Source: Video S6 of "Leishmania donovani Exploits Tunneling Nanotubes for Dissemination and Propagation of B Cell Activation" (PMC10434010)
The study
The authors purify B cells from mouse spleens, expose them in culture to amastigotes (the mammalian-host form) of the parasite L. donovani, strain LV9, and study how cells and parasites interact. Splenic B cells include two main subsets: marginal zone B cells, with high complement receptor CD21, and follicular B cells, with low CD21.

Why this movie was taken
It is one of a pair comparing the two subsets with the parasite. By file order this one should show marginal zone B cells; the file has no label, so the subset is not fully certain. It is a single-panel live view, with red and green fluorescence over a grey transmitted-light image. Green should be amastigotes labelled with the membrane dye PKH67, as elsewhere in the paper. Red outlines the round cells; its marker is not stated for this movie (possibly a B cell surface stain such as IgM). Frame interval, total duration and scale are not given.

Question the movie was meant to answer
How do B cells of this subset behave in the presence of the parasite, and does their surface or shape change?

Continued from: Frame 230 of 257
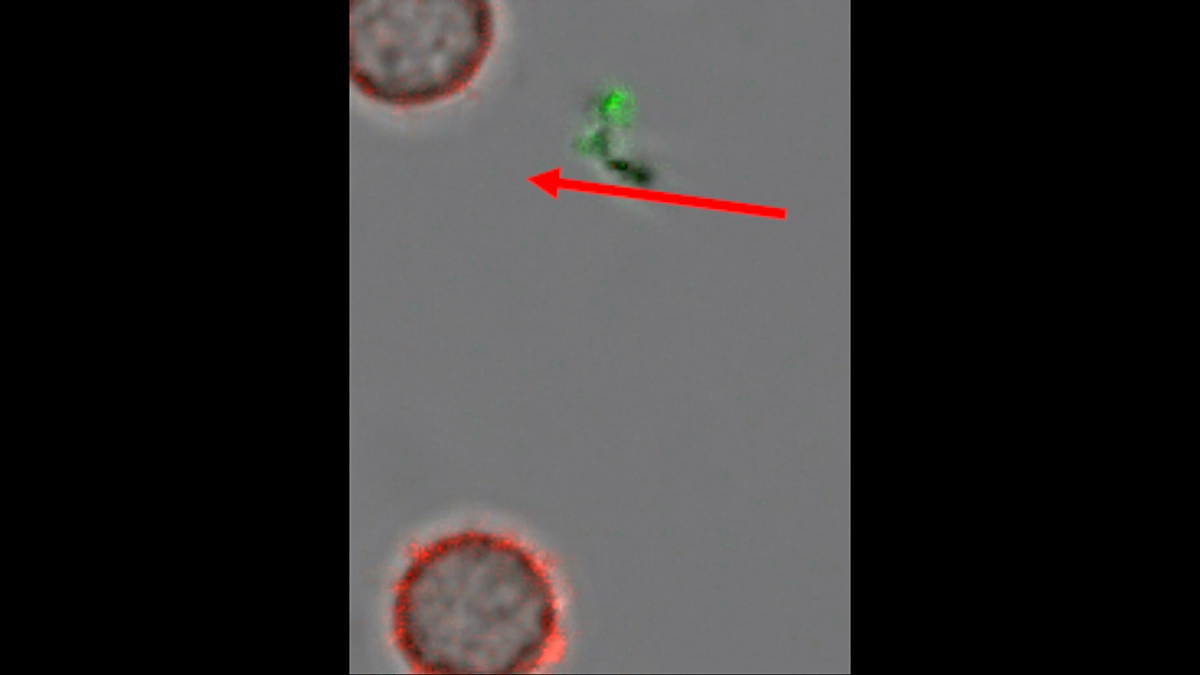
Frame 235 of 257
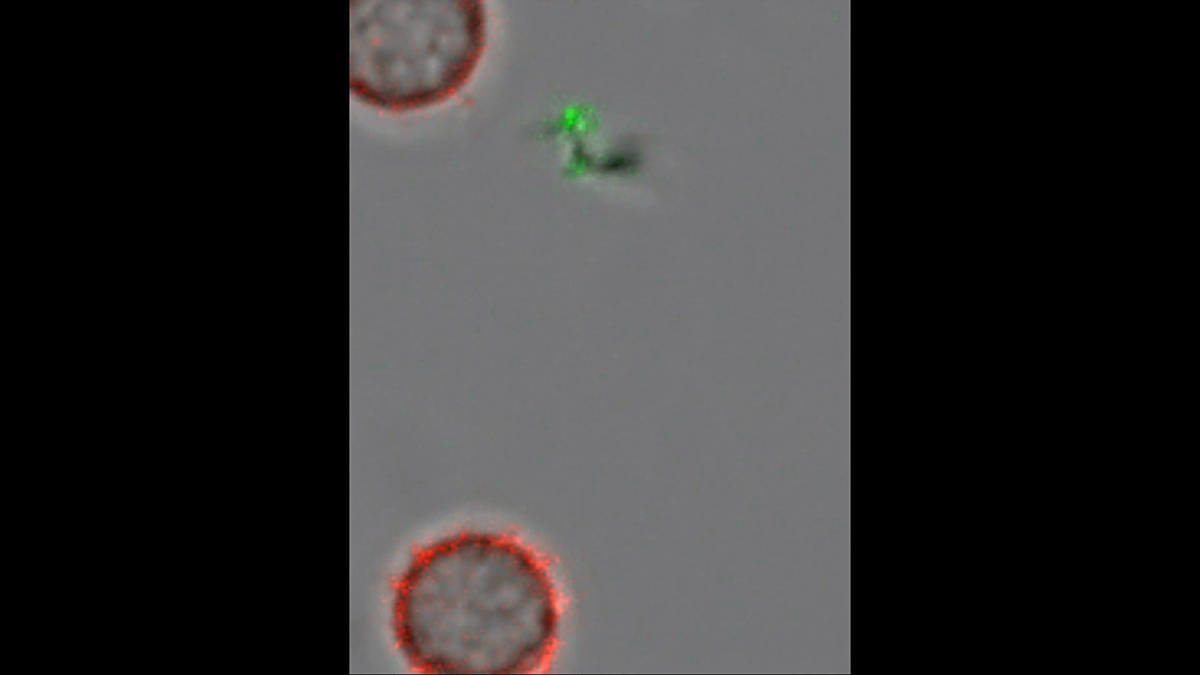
The amastigote cluster swings one end back toward the upper B cell by turning and bending, again without being caught. In one displayed step its main PKH67-positive body moves about a quarter of a cell diameter, while the dark arm moves much less and blurs, so much of the approach is reorientation rather than travel of the whole chain. The gap falls from roughly three quarters to about six tenths of a diameter, even though the B cell shifts slightly away. Passive tumbling still explains this best, since no process links them.

The lower B cell flattens the marker-rich bulge on its far flank into a thin band, while short spikes sharpen along its top and parasite-facing side. So rapid a loss fits folded membrane rather than a stable cap, and the rim stays labelled all round.

The upper B cell stays round. A marker-positive speck at its lower, parasite-facing rim becomes clearer, probably a short process coming into focus.

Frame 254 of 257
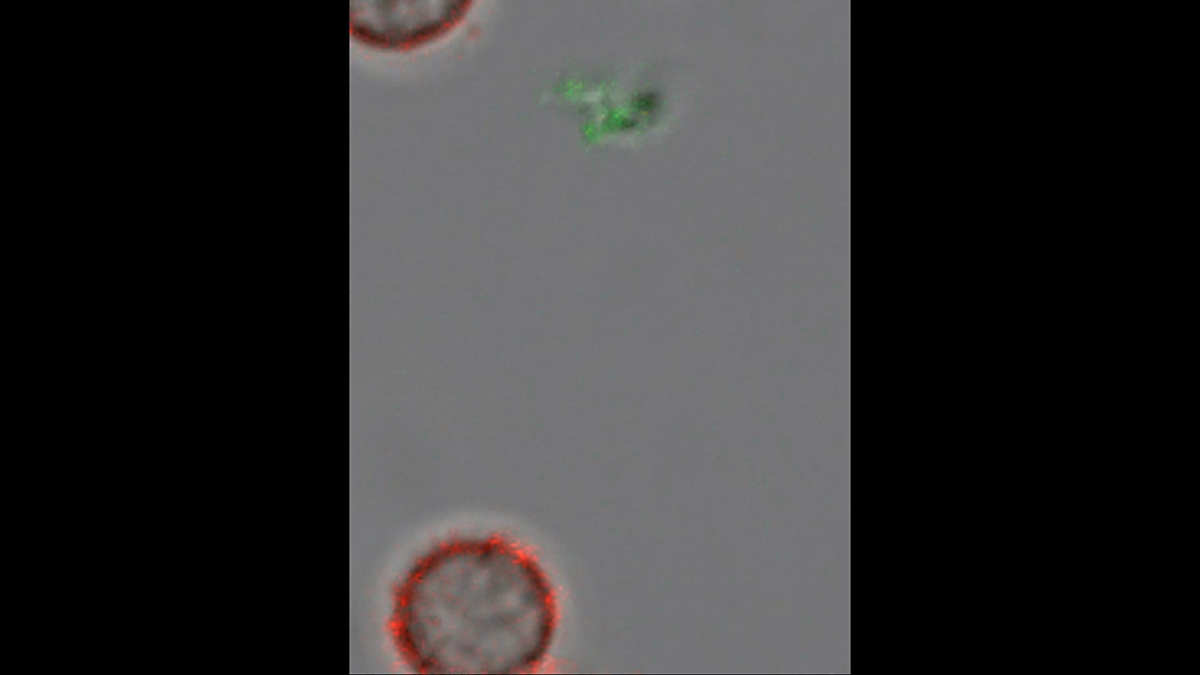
The amastigote cluster tumbles away from the upper B cell and only partly returns, so no contact is visible by this late stage. The gap widens over two displayed steps from roughly six tenths to about one cell diameter as the two separate, then narrows to about seven tenths when the cluster shifts after the B cell. Meanwhile the dark arm sharpens and then blurs, and PKH67 spreads from one strong body into dim grains over several, as expected of a jointed chain rotating through focus. The lower B cell stays put, so local flow or Brownian motion explains the movement better than stage drift.

The upper B cell carries its marker-positive speck along, supporting an attached process, and the visible part of its rim stays smoothly curved.

The lower B cell concentrates small tufts on its parasite-facing shoulder and on the opposite flank, still without a cap. Marker-rich material also appears at its lower edge, either a ruffle or a passing neighbour. Its continual remodelling is clear, but this movie cannot show that the parasite triggers it.

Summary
B cells meet particles through a surface that actin keeps reshaping and through fine processes that extend it. Amastigotes cannot swim, so contact depends on drift or capture. At frame 1, two round B cells and a small, jointed *L. donovani* cluster are separate, but a faint strand already lies near the parasites. By frame 30 the lower B cell shows a thread about one cell diameter long; at frames 31 to 36 its end meets the edge of the cluster in projection, and by frame 42 it has bent away. A strand comes within half a diameter of the parasites by frame 141, and at frames 151 to 162 it seems to continue into the upper cell's underside thread. Both cells therefore probably carry long, flexible processes. The lower cell ruffles repeatedly: tufts at three sites at frame 108, a nearly even rim by frame 173, and a renewed fringe at frame 186. The upper cell's body stays smooth and round. The cluster tumbles and comes within about a quarter of a diameter of the upper cell at frames 193 to 198, where a short process of that cell meets its edge in projection. It then separates, remaining about seven tenths away at frame 254. No lasting capture or uptake is visible.

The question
This movie answers the question partly. These B cells keep round bodies while forming ruffles and fine processes. The surface marker becomes locally uneven where the lower cell's membrane probably folds (frames 108, 186 and 254), but stays around the visible rim without forming a cap. The upper cell shows no clear surface change. Processes may touch the parasites briefly (frames 31 to 36 and 193 to 198), but neither cell body does, and a single focal plane cannot separate touch from overlap. Ruffling occurs on several sides, and a protrusion was already present at frame 1, so the movie does not show that parasites trigger it. In the paper's next movie file, B cells not touching a parasite also form marker-rich tufts, so such tufts do not require contact; there, one amastigote lies against a single weakly labelled B cell in most of the sampled frames, a closer association than any seen here. Without a parasite-free control, a timescale or confirmed subset identity, this movie cannot establish a response specific to marginal zone B cells.

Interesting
First, the upper B cell and the cluster each travel about 1.8 cell diameters in a similar direction, ending with roughly their starting gap, while the lower cell stays put. An unseen thread could link them, especially as processes twice reach the cluster's edge, but their individual steps are almost uncorrelated and the gap varies several-fold, which favours slow local flow plus independent Brownian motion. A slack tether is not excluded; confidence in one is low. Fast volumetric imaging with a bright membrane dye, tracer beads and gentle flow would test it.

Second, the lower cell labels about twice as strongly as the upper one, ruffles more and drifts less. They could differ in activation, adhesion or subset. The difference is clear, its cause uncertain. CD21/CD23 staining, an actin reporter and actin inhibition, with and without parasites, would separate these options.

Third, the parasites behave as a flexible chain with unequal PKH67. They could be aggregated, incompletely divided or joined by host membrane. Linkage is fairly certain, its nature is not. DNA and kinetoplast staining, host-membrane markers and electron microscopy would help.

